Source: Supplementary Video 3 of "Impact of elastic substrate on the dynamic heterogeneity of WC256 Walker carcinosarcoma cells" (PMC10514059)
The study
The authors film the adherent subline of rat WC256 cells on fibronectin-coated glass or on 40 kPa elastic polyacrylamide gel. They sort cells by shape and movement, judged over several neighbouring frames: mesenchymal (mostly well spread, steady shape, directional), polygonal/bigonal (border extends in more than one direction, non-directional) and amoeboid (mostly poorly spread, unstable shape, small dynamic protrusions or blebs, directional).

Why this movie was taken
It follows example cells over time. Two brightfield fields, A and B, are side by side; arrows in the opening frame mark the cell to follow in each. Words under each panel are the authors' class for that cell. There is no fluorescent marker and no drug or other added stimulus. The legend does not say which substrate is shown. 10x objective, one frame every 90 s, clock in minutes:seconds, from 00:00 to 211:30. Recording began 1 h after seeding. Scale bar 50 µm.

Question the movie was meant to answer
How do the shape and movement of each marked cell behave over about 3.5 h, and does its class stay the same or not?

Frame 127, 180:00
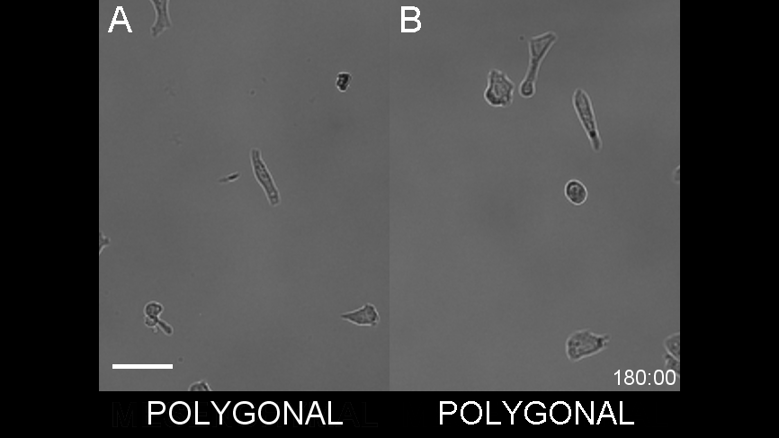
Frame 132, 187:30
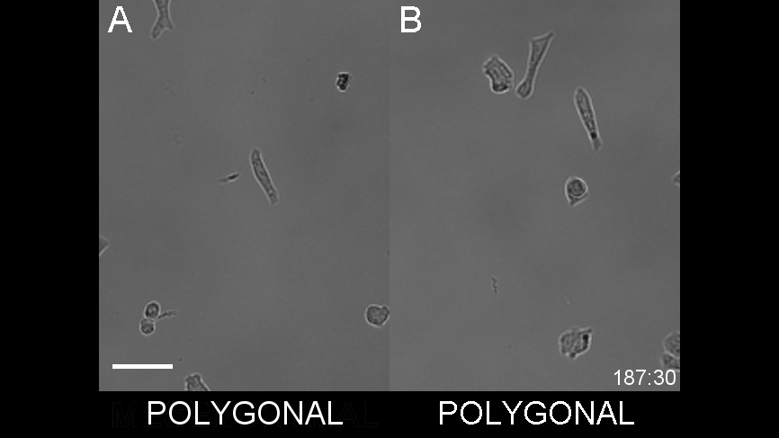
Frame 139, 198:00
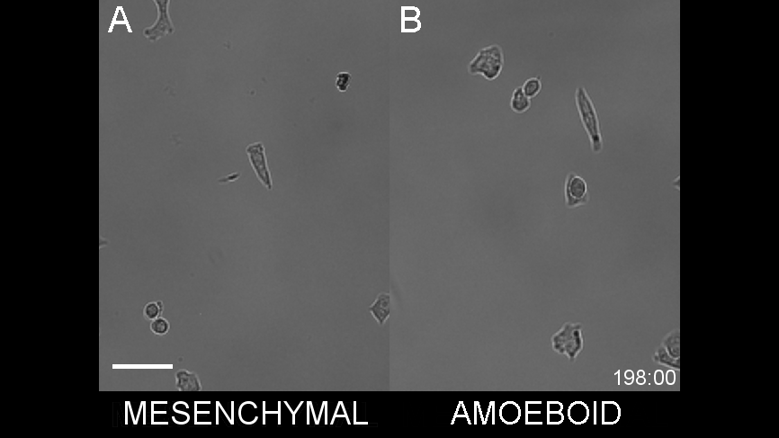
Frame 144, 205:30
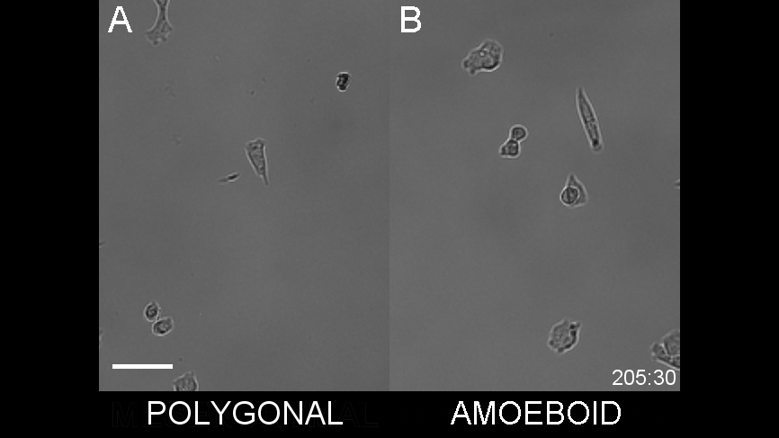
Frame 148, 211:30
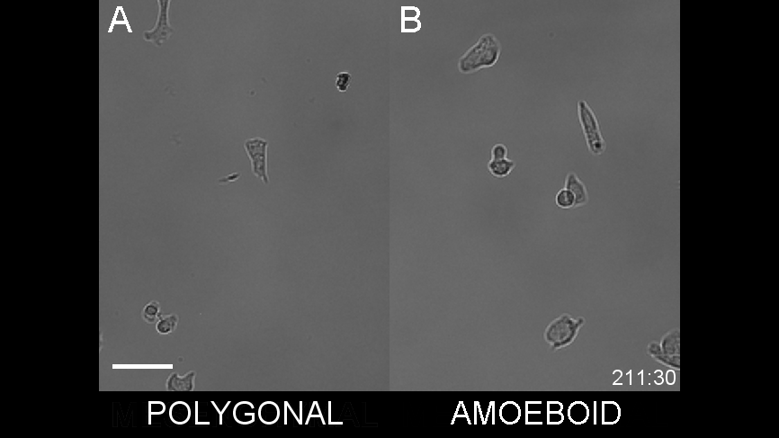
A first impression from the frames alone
A flared, held front recoils and becomes the persistent rear knob (polarity inversion). Seen: the flared end that had been the front narrows by 196:30, recoils by nearly 40 µm within 90 s, and rounds into a knob. The opposite end first advances only about 5 µm. The cell then travels about 40 µm toward its old tail side with that knob trailing, and the knob is still the rear when the path bends by 211:30. The usual account starts with a new front; here loss of the old front seems to come first. Inference: adhesion failure, not a new protrusion, may select the new axis, and the recoiled contractile material may become a uropod-like rear. The reversal is clear, but its cause is not.

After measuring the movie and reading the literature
Losing front snaps free and becomes the rear
In one film of one rat tumour cell, the old leading end let go within 90 seconds and trailed as the cell crawled the other way, but the old tail had begun growing about 44 minutes earlier, so the snap came late in the change and did not start it.

The event is real, and it is one event in one cell. In field B the marked, polygonal cell is stretched between a flared upper end and a narrow lower end. Between 196:30 and 198:00 the upper end recoils by 29 µm (body) to about 38 µm (with its thin fibre). The cell rounds into two lobes and travels 60 µm in 13.5 min towards its old tail side, the recoiled lobe trailing. Neighbours are continuous, so it is not a splice.

The proposed cause, adhesion failure choosing the new axis before any new protrusion, is not supported. It rested on the last step, where the old tail gains only 4 µm. Earlier frames show the old tail tip static until frame 109 (95% 106-112.5) and then extending at about 0.4 µm/min, by both masks: about 44 min and 19 µm before release. The old front stopped advancing at about frame 125 and had thinned to a tail by frame 136. What snapped was no longer a working front.

Several measurements limit this. Front narrowing starts at frame 109 or 117 depending on the mask, so it cannot be placed after tail growth. Until about frame 122 both ends lengthened, and the tail became the livelier end only from about frame 124. Tail widening is weakly timed, and a touching neighbour spoils frames 127-132. The safe statement is that the reversal was under way at both ends well before the release.

The knob is ordinary for this cell: it had one at the start and after a tail snap at frames 53-55. It is not a general result of release: of 7 releases inspected, 2 gave a knob-trailing amoeboid cell, both this cell; 4 did not and 1 left the field. Full reversal appears in neither other movie; one related two-ended release is in Supplementary Video 2.

Competition between ends, settled by release of the loser, is my inference, about 0.7. Mechanism is untested: no marker, no perturbation, 90 s sampling.

The paper defines polygonal cells partly by tearing off one adhesion site, and shows amoeboid cells to be the fastest, so faster movement after the switch is expected. All six figures and the legends were opened; none shows the fate of the ends, and Fig. 2C follows this cell but stops before the recoil. The nearest opened paper, PMC11062138, already links lasting rear protrusions to reversals on lanes. What is left is one unconfined example, of low interest.

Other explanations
1. The reader's: adhesion failure, not new protrusion, selects the axis. For: front narrowing starts as early as tail extension (tight mask), only 4 µm advance in the release step, and fast travel begins only after release. Against: tail extension about 44 min before release, which meets the reader's own refuting condition in kind (though growth is slow, 0.39 µm/min, and Rac was not seen). About 0.15. A gradual weakening of the front that starts with tail growth is not excluded.
2. Neighbour contact at the old tail (frames 127-132). For: it falls before the reversal completes. Against: tail extension began at frame 109; the cell is not driven away from the contacted end. About 0.1. It may have contributed to the late phase.
3. Pre-division rounding or injury: active movement, no division by the end of the film. About 0.03.
4. Splice, drift or focus artefact: neighbours continuous. Under 0.01.

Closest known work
Nearest opened: PMC11062138 (passages), review of 1D mesenchymal migration: spontaneous reversals, stick-slip adhesion, competing protrusions, and 'long lasting rearward protrusions at the back increase the propensity of a direction reversal' (Amiri et al. 2023). Same: rear growth before reversal. Differs: MDA-MB-231 on lanes. Left as new: only an unconfined WC256 example in which reversal coincides with a polygonal-to-amoeboid switch.
PMC7153896 (opened, passages): reversal on short lanes after front loss at the lane end; imposed boundary.
PMC4749172 (opened, passages): WC256 cells reverse when an electric field is reversed; imposed cue; no fate of ends in the passages read.
PMC5863766 (not opened, abstract): rear-driven v front-driven start of migration.
PMC6941913, Hennig et al. 2020 (could not be opened): stick-slip symmetry breaking; title only.

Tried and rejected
Automated retraction search in all three movies gave many debris, border and merged-cell hits, so releases were inspected by eye; this is a convenience set, not a census. The 7: marked cell frames 53-55 and 138-139 (knob); not followed by a knob-trailing amoeboid cell: main neighbour 123-124, other2 middle cell 12-13, other2 top-right cell 29-37 and other2 lower cell 35-37; left the field: other2 top-right 75-76. Loose mask merged the neighbour; tight mask and manual cut still fail in frames 127-132. Debris template match for drift inconclusive. Neighbour trigger not favoured on timing.

